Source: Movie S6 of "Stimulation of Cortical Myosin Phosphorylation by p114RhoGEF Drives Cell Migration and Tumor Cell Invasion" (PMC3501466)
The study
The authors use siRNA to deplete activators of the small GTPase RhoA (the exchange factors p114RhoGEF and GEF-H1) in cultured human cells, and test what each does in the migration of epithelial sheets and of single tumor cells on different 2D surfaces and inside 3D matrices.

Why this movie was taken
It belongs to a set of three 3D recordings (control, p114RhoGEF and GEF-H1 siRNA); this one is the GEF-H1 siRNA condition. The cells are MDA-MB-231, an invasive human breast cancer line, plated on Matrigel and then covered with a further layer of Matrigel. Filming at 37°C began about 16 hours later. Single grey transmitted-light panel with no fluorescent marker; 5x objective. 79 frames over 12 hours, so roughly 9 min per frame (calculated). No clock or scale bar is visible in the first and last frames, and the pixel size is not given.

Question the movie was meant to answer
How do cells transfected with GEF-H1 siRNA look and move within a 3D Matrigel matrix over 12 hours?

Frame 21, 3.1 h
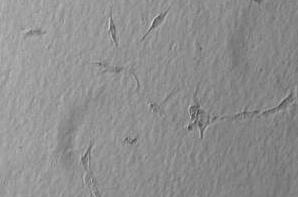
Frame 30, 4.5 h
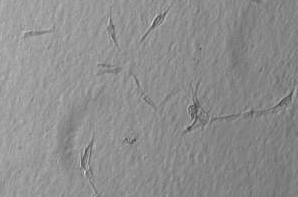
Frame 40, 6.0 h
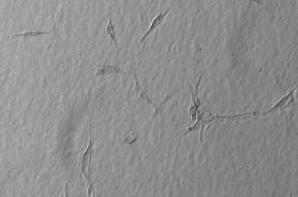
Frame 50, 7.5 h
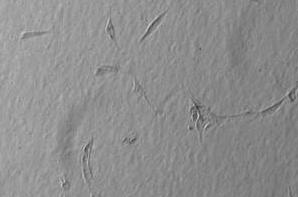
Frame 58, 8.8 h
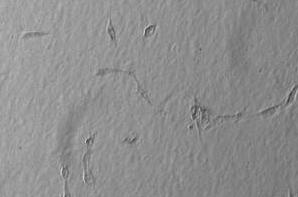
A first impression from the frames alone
The thick cell body appears to shuttle between two fixed stations along one track. Frames: the thick part sits at the lower station until about 3.4 h and again near 4.3-4.8 h. It is at the upper station, as a wedge or crescent, at about 5.7-8.5 h, back at the lower station at about 8.8-10.2 h, and at the upper one again from about 10.6 h. The overall line and both end points barely move. Inference: one cell may reverse polarity repeatedly along a self-made or pre-existing 1D channel, with the nucleus and body hopping between anchored ends. This would explain high activity with no net travel. The notes treat each shift separately. The main alternative is two resident cells whose thickness alternates, supported by the crescent that thickens separately at 3.4-4.0 h while the collapsed body is still visible below it.

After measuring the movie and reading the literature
Cell mass slides back and forth in gel
In a 12-hour film of GEF-H1-depleted breast cancer cells in Matrigel, material on one of six measured tracks made one full and one partial trip towards one end and back; whether this is one cell or two could not be tested, and a cell reversing along its track is also seen in the control film.

The lead said that a cell body shuttles repeatedly between two fixed stations along one track. First, what could not be tested: the film has no nuclear, membrane or matrix label, so the number of cells, nuclear movement, polarity reversal and a self-made channel remain open. The only proxy for exchange of mass between the stations was not significant (r=-0.31 against a null limit of -0.41).

What is seen is one track of six measured, with one full and one partial excursion. Drift is about 1.4 pixels. The body first lies in the lower half, with a thin line running to the upper point. At about 2 h it contracts to the lower end and rounds up, leaving a thin arc above. It then climbs gradually while the arc thickens; the two join at about 4.5-5 h and the upper part later dominates. At about 8.8-9.5 h the mass moves part of the way down, returning by about 9.8 h, and ends compact at the upper end with a faint remnant below. The partial trip survives in 95% of randomised measurement paths, but a continuity-constrained tracker misses it and counts one reversal. The reported lower stay at 4.3-4.8 h is part of the slow return.

For one cell: the early connecting line, the smooth climb, and the mirrored layouts early and at the end. Against: two objects separated by background in frames 15-25, though that test's margin over empty gel is thin, and an arc that thickens while separate. The upper part also changes together with the left-hand cell (r=+0.37, above its null), which shared focus or tension could cause. I put one cell at about 55%.

It is not specific to GEF-H1. In the control movie a cell leaves along its line, returns and leaves again, and another track appears to be re-entered in the opposite direction after a division; both were followed by eye in every fifth frame. The p114RhoGEF movie is ambiguous because its tracks hold several cells.

The source paper gives stills and accumulated distances for 3D (Fig 5) and mentions no reversal in the passages read. Back-and-forth movement about a fixed position in 3D matrix is known (PMC9395190), as are oscillation in bipolar cells (PMC3972233) and two-site hopping of MDA-MB-231 cells (described in PMC12392504). What remains is one uncertain example. A modest inference: accumulated distance counts such reversals as travel.

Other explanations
1. Two cells sharing one track, each changing shape (about 30%). For: coexistence in frames 15-30, the crescent thickens while separate; shared tracks occur in control and p114 movies. Against: no compact lower body at frames 76-79 (it could be out of focus); continuous upward glide of the lower body.
2. The arc is a process of the left-hand cell, which abuts the upper end (about 10%). For: contact in frames 13-27 and 55-63; frame-to-frame changes correlate +0.37, above the shift-null 95% of 0.20. Against: transfer of mass from the left cell predicts a negative, not a positive, correlation; shared focus or tension would give a positive one.
3. Focus or drift (about 5%). Against: drift small, empty paths flat, the rounded body changes position as well as sharpness. Focus was not measured directly and could hide thin connections or a second cell.

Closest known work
Nearest opened: PMC9395190 (Godeau 2022; passages). In 3D cell-derived matrix some fibroblasts move back and forth along a constant central position, with contractile zones on both sides of the nucleus. Same: back-and-forth without net travel in 3D. Differs: fibroblasts, contraction periods of minutes.
PMC3972233 (opened, passages): bipolar glioma cells on printed lines show oscillation of the nucleus (C6) or whole cell (U87). Same: shuttling on one axis over hours. Differs: 2D patterns, other cells.
PMC12392504 (opened, passages): model paper describing earlier experiments in which MDA-MB-231 cells hop persistently between two adhesive squares joined by a bridge. Same: cell line, two stations. Differs: imposed 2D pattern.
PMC9110550, PMC10729874: abstracts only, cancer cells in collagen channels or microtracks. From memory, not found by search: zyxin-depleted fibrosarcoma cells oscillating in 3D collagen (lead only).
Left as new: at most one uncertain example in unpatterned Matrigel.

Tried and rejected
Minimum-based gap test: called a gap in nearly every frame, including visibly continuous ones, so discarded; replaced by a segment-mean test, itself with a thin margin. Heaviest-window tracker: false hop at frame 30. Ridge tracker on 11 tracks: reversals of ≥8 px were 1, 0, 0, 0, 1, 0 in six GEF-H1 tracks, 0, 2, 2 in three control tracks and 2, 2 in two p114 tracks; tracks hold several cells and the tracker jumps between them, so these are not rates, but they do not point to more reversal after GEF-H1 depletion. Station exchange: not significant. Total contrast was too noisy (548 to 1536) to tell one cell from two. Reversal rates between conditions: not attempted, one field each.

